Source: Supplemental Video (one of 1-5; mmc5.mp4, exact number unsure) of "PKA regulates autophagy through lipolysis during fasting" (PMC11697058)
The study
The authors fast C. elegans for short (4 h) or long (8 h) periods and study how lipid breakdown, the kinases PKA and AMPK, and autophagy are related. In the behavioural part they give worms the AMPK activator berberine during short fasting to induce autophagy, then measure foraging, body bending, pharyngeal pumping and lifespan.

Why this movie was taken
It belongs to the body-bending assay, in which worms are suspended in M9 buffer and their movements are analysed. The printed label reads "FCCP 10µM": this worm was treated with FCCP, a mitochondrial oxidative phosphorylation uncoupler, used as a comparison treatment in this assay. One worm is seen in a single portrait panel between black side bars. No fluorescent marker is described for this assay. Strain, feeding state, duration of FCCP treatment, frame interval and scale are not given for this movie.

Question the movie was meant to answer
How does a worm treated with FCCP move in liquid, and how often does its body bend?

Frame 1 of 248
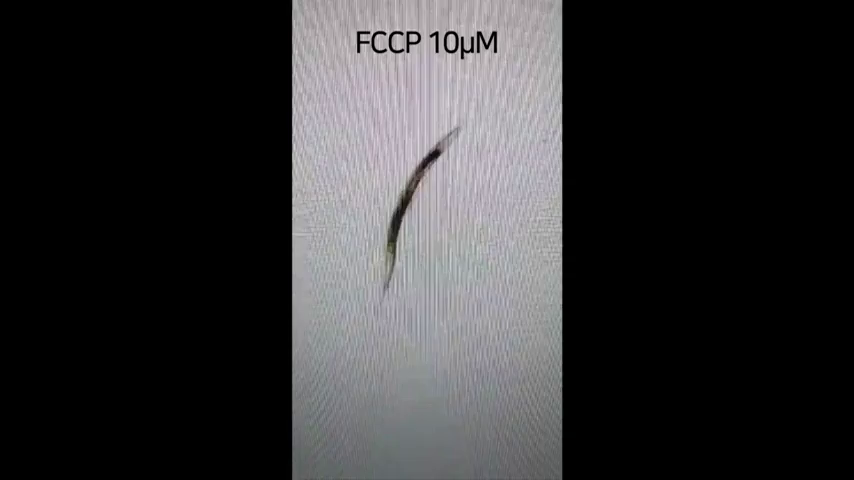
This worm swims by alternately contracting the body-wall muscles along its dorsal and ventral sides, against a cuticle held taut by internal pressure. Cholinergic motor neurons excite the muscle on one side while GABAergic neurons relax the opposite side, and stretch feedback passes the bend along the body. In liquid, healthy adults typically make broad C-shaped bends that switch sides about one to two times per second.

Each bend costs ATP, for myosin cycling and for pumping calcium back into the sarcoplasmic reticulum. FCCP carries protons across the inner mitochondrial membrane, so respiration continues while ATP synthesis is undercut; falling ATP can also activate AMPK. The movie therefore asks how much thrashing the neuromuscular system sustains under this stress.

At this moment the worm holds one shallow curve along its whole length, with slightly more shortening on the concave side. The intestine, whose granules and stored fat absorb and scatter light, makes most of the trunk dark. The shorter clear end is probably the head with its pharynx, and the end drawn out to a fine point the tail. The body looks intact, but one posture cannot separate a passing swimming bend from weak or stalled movement.

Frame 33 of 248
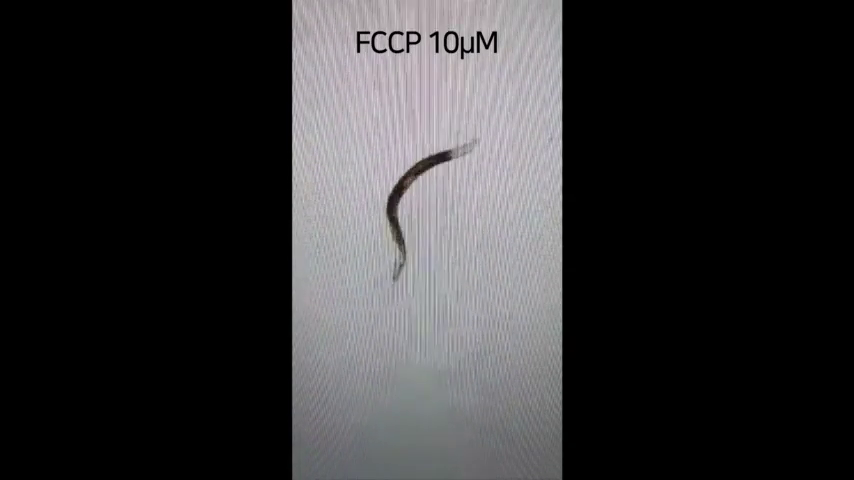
The worm's motor circuit is still working, so the earlier shallow curve was not a permanent stall. After a nearly still stretch, muscle on the concave side shortens strongly and the anterior body swings into a deep bend. The body then partly unbends and the clear end tips briefly toward the opposite side, before the same side contracts again into the present deep curve. The larger sweep of the clear end supports calling it the head.

The bends are uneven: the midbody flattens but keeps its original direction of curvature in the views sampled, so two same-side bends are seen without a full C-shaped reversal. The counter-bend near the tail shows that opposing muscle can still contract, probably as posterior segments lag behind the midbody.

Enough ATP, perhaps partly glycolytic, evidently remains for contraction and relaxation. The pause and one-sided strokes could reflect energy shortage under FCCP, but swimming worms also pause spontaneously, and there is no untreated worm here for comparison.

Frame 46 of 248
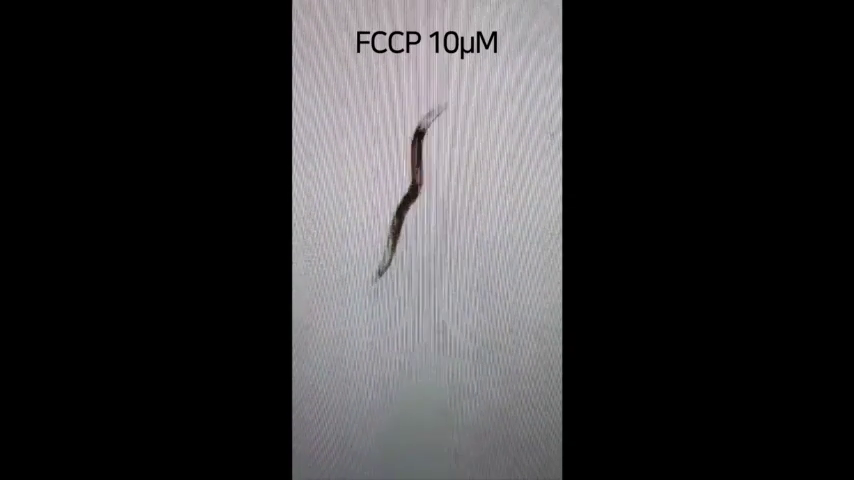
The worm now alternates sides, which corrects the one-sided impression from the last note. From the deep bend, muscle on the opposite side of the anterior body contracts and the head swings across. That new bend passes backward into the midbody, where the pale patch along the intestine goes from lying within the old curve to lying within the opposite one. Ahead of it, the head has already begun to turn back toward the original side. Behind it, the old bend flattens and the tail straightens.

A head-to-tail wave belongs to the forward motor programme. It probably reflects B-type motor neurons driving each segment after sensing the bend in front, so this coupling survives FCCP here. The wave weakens in the midbody, however, and the body forms a shallow S rather than the single broad C typical of swimming. Reduced muscle force from ATP shortage could explain that, but so could a brief slowing or change of gait, and the unknown frame interval prevents a bending rate.

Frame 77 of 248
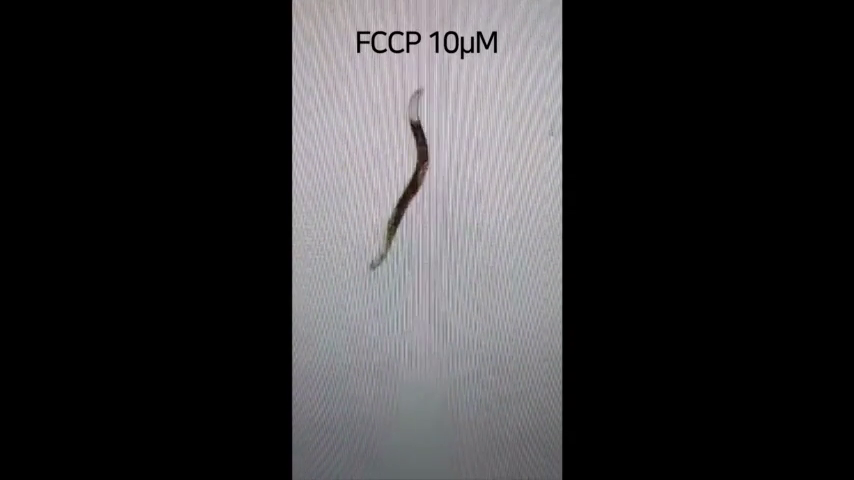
The worm is now swimming rhythmically, with dorsal and ventral muscle taking turns over nearly two full cycles. From the S, the body straightens, then the anterior trunk folds into a broad C toward one side. The head swings back across, the opposite muscle makes an equally clear anterior bend, and the head then returns to the first side, its tip already starting the next reversal. The broad C shows that the shallow S in the last note was largely a transition between strokes, so it is weak evidence for reduced force.

The second bend passes backward into the midbody and shrinks toward the tail, which mostly trails. This fits B-type motor neurons relaying stretch from segment to segment (reviewed in PMC8560089). The bend loses more than half its depth by mid-body, whereas in an untreated worm filmed for the same assay it stays about equally deep through the front two-thirds, so propagation looks weak here.

Each neck cycle takes roughly 16–18 frames. The untreated worm needs about 11–12 frames, so if both movies play at the same speed this worm bends distinctly more slowly, although ATP supply evidently still covers repeated contraction and relaxation without the earlier pause.

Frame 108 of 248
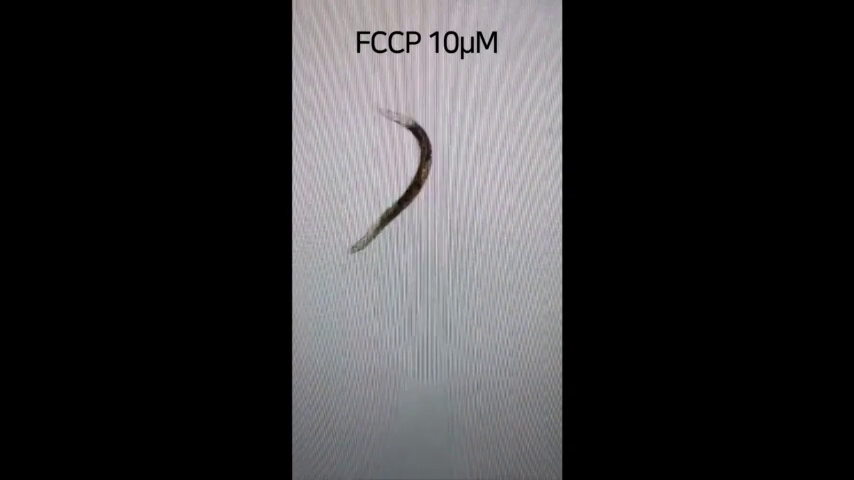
The worm keeps the same pace for one more stroke, then slows. From the S posture, muscle on one side quickly folds the anterior trunk into a sharp bend, about 19 frames after the last bend on that side. The trunk holds this for a few frames while the head tip begins to turn back, then unbends quickly as a shallow remnant passes into the midbody. The body then stays nearly straight for about ten frames, with only the head and neck tipped slightly the other way. Only after this does the opposite side contract, first near the head and then through the midbody, into the present broad C.

The delay lies between strokes: the trunk is late to start the new bend, while each fold and release is still fast.

Both sides can still bend the trunk deeply, so FCCP has not abolished force or alternation. A straight, waiting trunk does not look like muscle stuck in contraction for lack of calcium pumping. A late command from the motor circuit fits better, and normal variation in timing could also produce it.

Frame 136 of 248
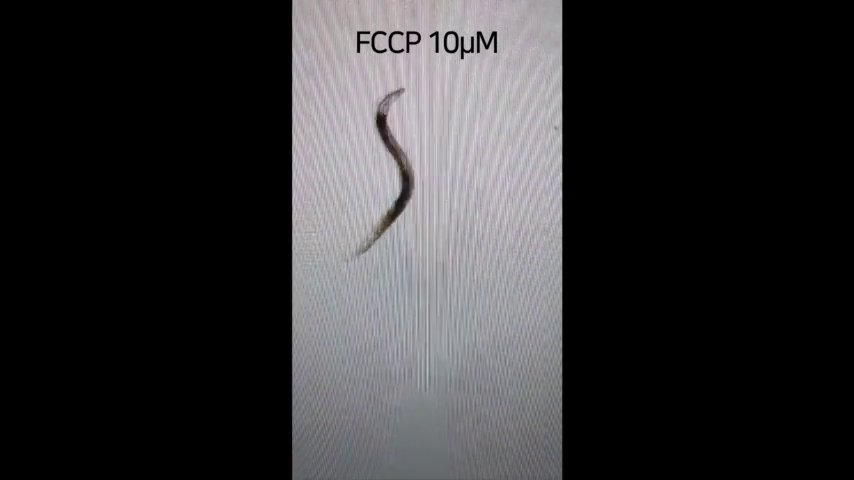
The worm holds one trunk bend for a long time, then releases it quickly into a head-to-tail wave. Muscle on the concave side first deepens the C, then keeps it almost unchanged for roughly 10–15 frames. During this hold the head tip already curls back the other way, so head muscles, which have their own motor neurons, are reversing before the trunk does. The head then swings across and the anterior trunk unbends within about five frames, while the old bend moves behind the pale intestinal patch and the tail trails.

The previous hold was on the opposite side, so holding is not confined to one muscle side. The quick release weakens my suggestion of slow calcium removal, although opposing muscle and cuticle recoil could also drive the unbending. Delayed switching in the trunk motor circuit is probably a better fit, whether or not FCCP causes it. This single reversal takes nearly as long as the last full cycle, so the rhythm is irregular and currently slower.

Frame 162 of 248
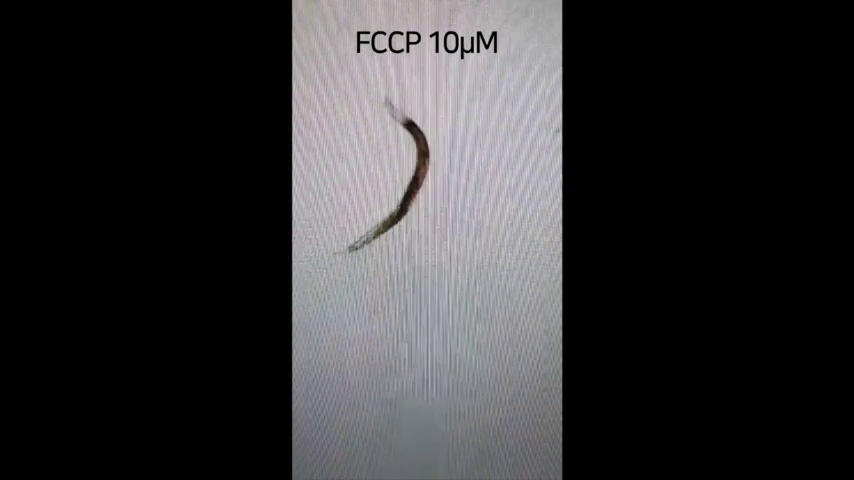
The worm has sped up again but bends mainly toward one side. From the S, the small anterior counter-bend flattens instead of passing backward, and muscle on the side of the last held C folds the whole trunk into a new C. The deepest part of the curve moves toward the tail while the head reverses, restoring the S. This second counter-bend does travel back, almost straightening the midbody, before the favoured side contracts again into the present shallower C.

The two C-bends are about 17 frames apart, back to the pace seen before the long hold. The hold was therefore temporary, which argues against a steady loss of ATP as its cause.

Because the head keeps alternating, the bias probably arises in the trunk, where a strongly bent midbody may resist an opposing wave or feed back through stretch-sensitive motor neurons. Steering or uneven muscle drive would look similar, and FCCP's contribution remains unresolved.

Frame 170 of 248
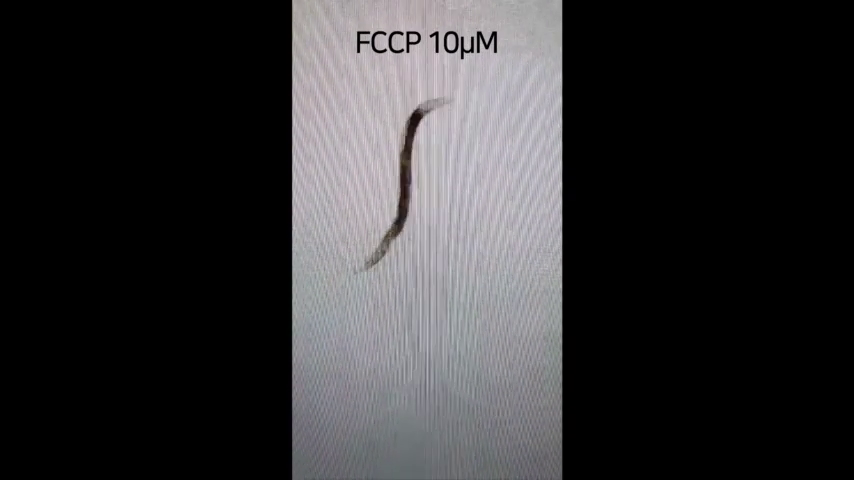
The worm is reversing its bend from the head backward, and this time the opposing contraction enters the anterior trunk. The old C first shifts slightly toward the tail while the head straightens. The head then swings across within about three frames, bending sharply to the other side, and the front of the intestine-filled trunk begins to follow. The midbody is now nearly straight, leaving the old curvature mainly behind it, near the tail.

This order fits head motor neurons switching first and trunk motor neurons following, with opposing muscle excited as the formerly shortened side relaxes. The trunk can therefore still leave its favoured side. The shallower preceding C may have made this easier, which would fit my suggestion that a deep bend resists reversal, though one stroke cannot test it.

The fast release again argues against persistently slow relaxation under FCCP. A full opposite C has not yet formed, so the one-sided bias may remain.

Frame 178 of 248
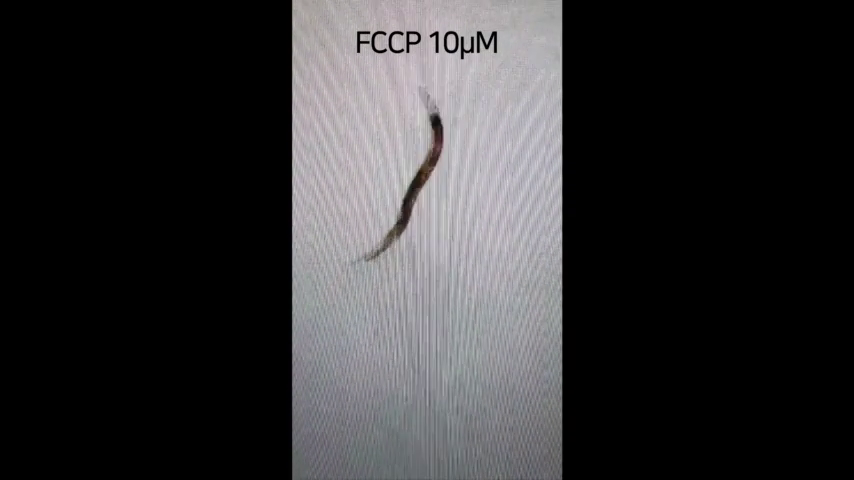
The worm returns to its favoured side before the opposing contraction becomes a full C, so the one-sided bias persists. The opposing bend leaves the head and moves into the anterior trunk, becoming shallower as it goes, and by now only a slight remnant curves the midbody. Meanwhile the head straightens, then swings across within about three frames, and the anterior trunk folds toward the favoured side. The tail still carries the earlier bend on that side, so three successive curves share the body.

At the neck the opposing bend was as deep as the favoured bend before it, so the muscle there contracts well on both sides and the loss happens as the wave moves back. This weakens my idea that a deep bend blocks reversal, because the opposing wave faded even after a shallower C. Weak relay of the opposing wave along the trunk, unequal dorsal and ventral drive, or steering now seems more likely.

The favoured-side stroke starts about 19 frames after the last one began, a little longer than the 16 before it. Under FCCP the worm still switches quickly.

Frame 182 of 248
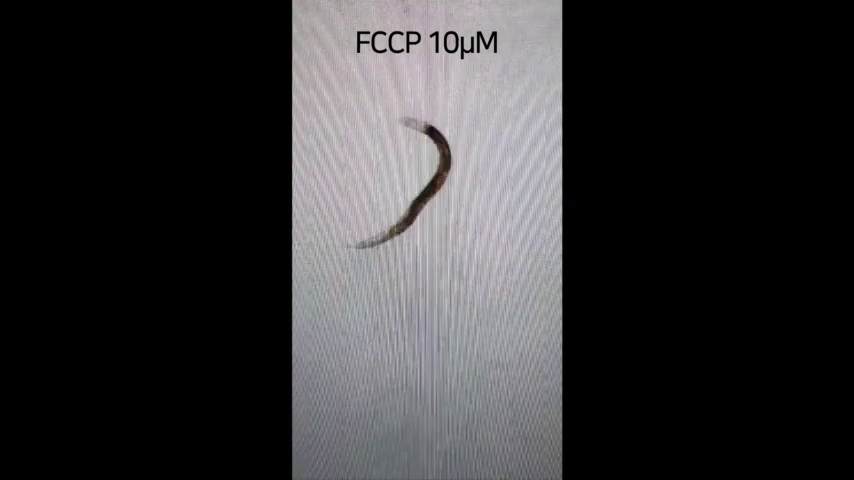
The worm completes most of the power stroke it had just begun: muscle on the favoured side keeps shortening in the anterior trunk, deepening its curve into a C. The head is carried inward with it and has not yet turned back. Most of this folding takes about three frames, although repeated and blended frames make its exact speed uncertain.

The slight opposing curve behind the midbody is almost gone. The favoured-side bends in front of and behind it are now nearly joined, so that stroke probably fades before it can bend the tail. B-type motor neurons may be passing on the new bend before the weaker one finishes, with favoured-side contraction pulling the midbody straight.

The vigorous fold shows that FCCP-treated muscle can still develop force quickly, so general ATP shortage explains the bias poorly. Uneven dorsal–ventral drive or steering remains likelier. This is the third C in a row on that side, with no full opposing C between.

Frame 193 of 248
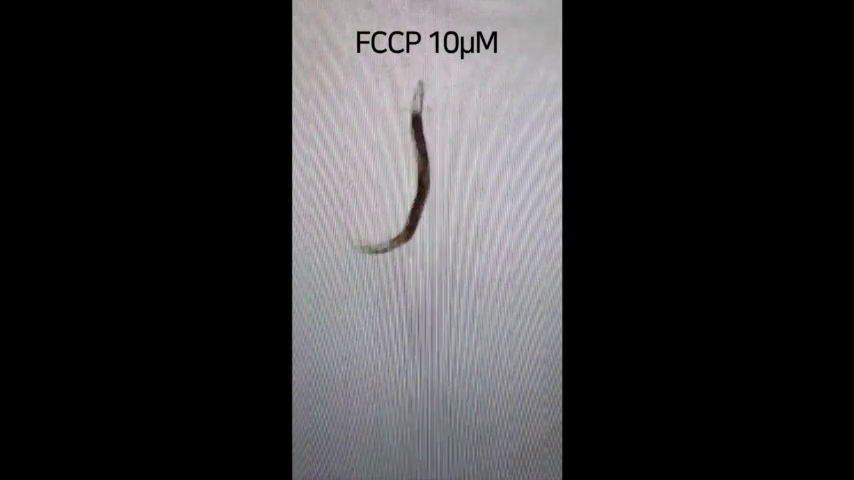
The worm finishes its favoured-side stroke and starts another reversal. The bends in the anterior trunk and near the tail first join into one C, confirming that the weak opposing stroke was erased before it reached the tail. The deepest trunk curve slides backward past the pale intestinal patch while the head begins to straighten. After this brief hold, the head swings across and the anterior trunk unbends within about four frames, leaving a shallow midbody curve and a sharper bend near the tail.

The slight opposing bend at the neck suggests that head motor neurons have switched, while posterior muscle probably still expresses the old stroke, perhaps aided by drag and the merged bends. The tail therefore does not always simply trail, as I described earlier.

This head reversal comes roughly 23 frames after the last comparable one, so the 16–17-frame rhythm is not steady. FCCP leaves head-to-tail coordination working, but whether this opposing bend will become a full C is not yet visible.

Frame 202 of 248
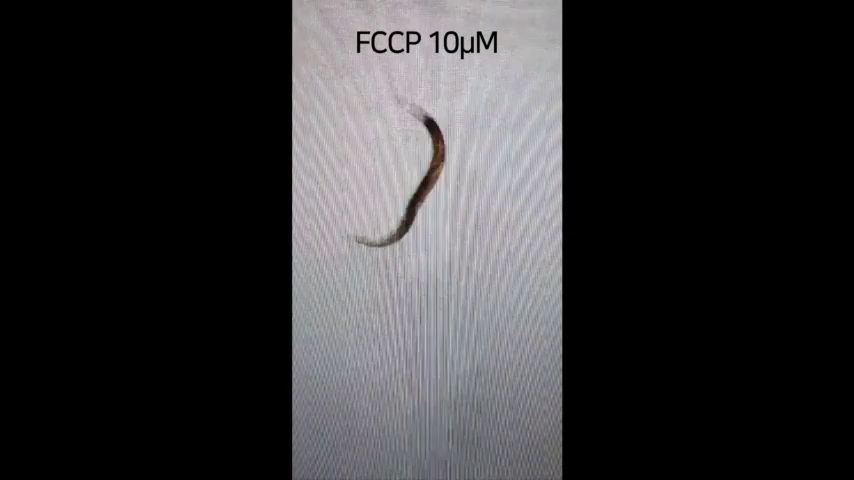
The opposing stroke again falls short of a full C, and the worm starts a fourth C toward its favoured side. Over about four frames the head and anterior trunk swing to the opposite side and the midbody straightens. While that anterior bend is still at its clearest, the head tip already curls back. The head then swings across and anterior muscle on the favoured side contracts, leaving only a slight opposing curve behind the midbody. The tail keeps its old favoured-side bend throughout, so the opposing wave has not reached it.

Timing may matter more than force: the trunk spent roughly 15 frames in the favoured stroke but only about six in the opposing one. Head motor neurons probably switch back before opposing trunk muscle can build a deep bend, as a sustained steering bias would produce.

Favoured strokes are now about 23 frames apart, so the rhythm is slower than the earlier 16–17. The new fold is nonetheless rapid, so FCCP has not visibly exhausted this muscle.

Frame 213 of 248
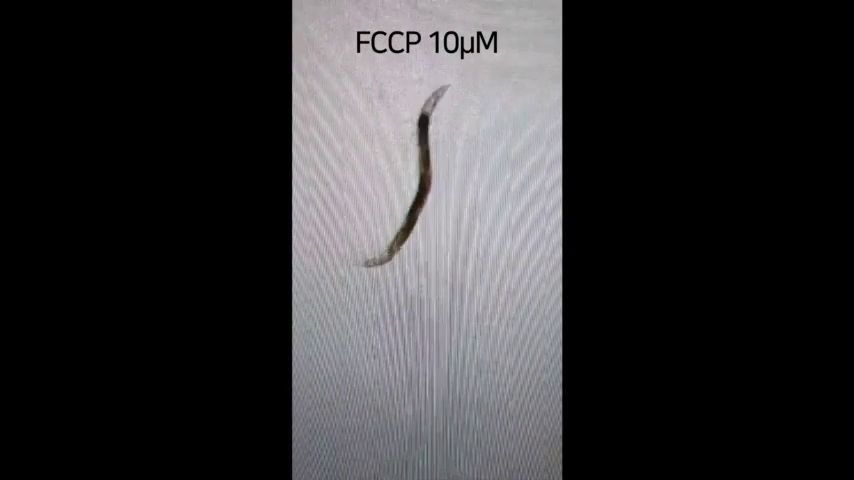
The worm finishes its fourth favoured-side C and reverses again, this time without holding the bend for long. The anterior curve moves backward to the pale intestinal patch, and the slight opposing curve behind the midbody flattens, so the bends of trunk and tail again merge into one open C. The head then straightens and swings across within about four to six frames, while the anterior trunk unbends almost completely. A shallow favoured-side curve remains in the midbody, and the tail stays bent.

The anterior trunk stayed on this side for about 13 frames, against about 17 in the previous stroke, so a long favoured stroke is not needed for the bias. Head motor neurons probably switched somewhat earlier, and the C is accordingly a little shallower.

The worm reached a similar posture about 20 frames ago, so one cycle took about that long. FCCP still leaves switching and backward propagation intact; the head has crossed over, but a full opposing C has not yet formed.

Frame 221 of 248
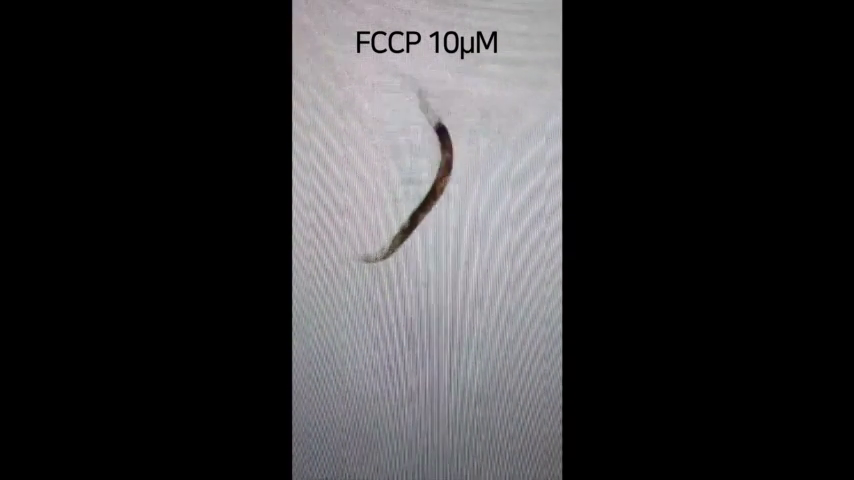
The worm's opposing stroke again fades behind the neck, and a fifth C begins toward the favoured side. The head and anterior trunk first bend a little further to the opposite side, and this shallow curve moves back far enough to straighten the midbody but does not reach the tail, which keeps its favoured-side bend. After about four frames the head swings back and the anterior trunk follows. Muscle on the favoured side then folds the trunk quickly into the present C, which joins the tail bend directly, with almost no opposing curve left between them.

The opposing bend lasted about five frames in the anterior trunk but eight or nine at the neck, where favoured bends have lasted roughly 8 to 13. The neck therefore alternates fairly evenly, and an early end to opposing drive from the head explains little of the bias. The opposing wave seems instead to be lost as it travels, perhaps because trunk motor neurons relay it weakly or the persistently bent rear opposes it.

Favoured strokes are now about 17–20 frames apart, so the rhythm varies without progressive slowing under FCCP.

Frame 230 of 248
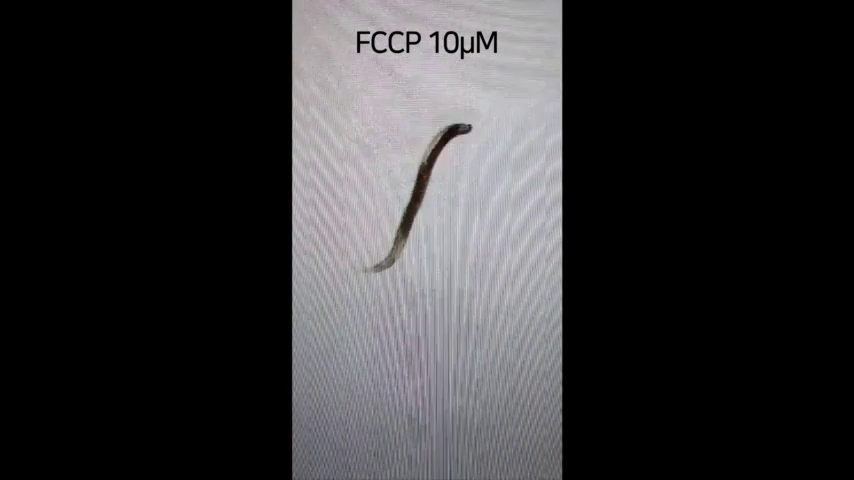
The worm ends its fifth favoured-side C after only a brief hold and sends another opposing bend back from the head. Muscle on the favoured side first deepens the trunk curve slightly, and its deepest part slides back to the pale intestinal patch while the head tip begins to straighten. Within about five frames the head then swings across, the anterior trunk unbends, and the front of the intestine-filled trunk curves clearly to the opposite side. The head now looks short and dark, so it probably also tips out of the focal plane. The midbody is nearly straight, but the tail keeps its favoured-side bend, giving an S.

This order again fits head motor neurons switching first, with trunk neurons and muscle following. The opposing muscle bends the neck about as deeply as the favoured muscle did, so weakness of that muscle under FCCP is an unlikely cause of the bias; loss of the opposing wave along the trunk remains likelier. The head has not yet turned back, so this stroke could still become a full C.

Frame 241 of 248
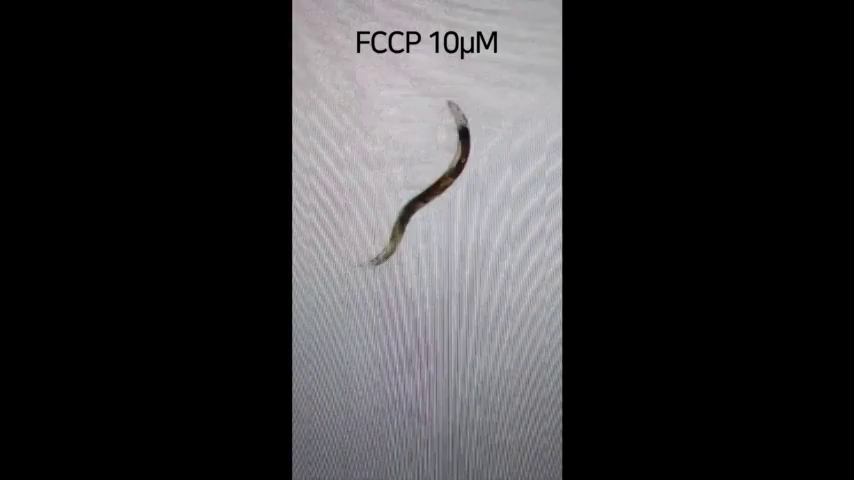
The worm ends its opposing head bend and begins a sixth favoured-side bend, but this time the opposing bend survives in the trunk. The head straightens rapidly, within about two frames, and the anterior trunk nearly flattens. Favoured-side muscle then curves the neck gradually, before folding the anterior trunk more sharply in the last two frames. Meanwhile the opposing bend leaves the anterior trunk and reappears behind the midbody, where it becomes clearer. The tail keeps its favoured-side bend, giving three alternating curves.

The preceding stroke left almost no opposing curve at this stage, although its neck bend lasted about as long, so the wave is not always lost on the way back. B-type motor neurons probably relay it to posterior muscle here, perhaps because the slower start of the favoured fold gives it time to travel, although drag from the swinging front could deepen it passively.

Favoured strokes are roughly 17–20 frames apart, within the earlier range, so the movie still shows no progressive slowing under FCCP.

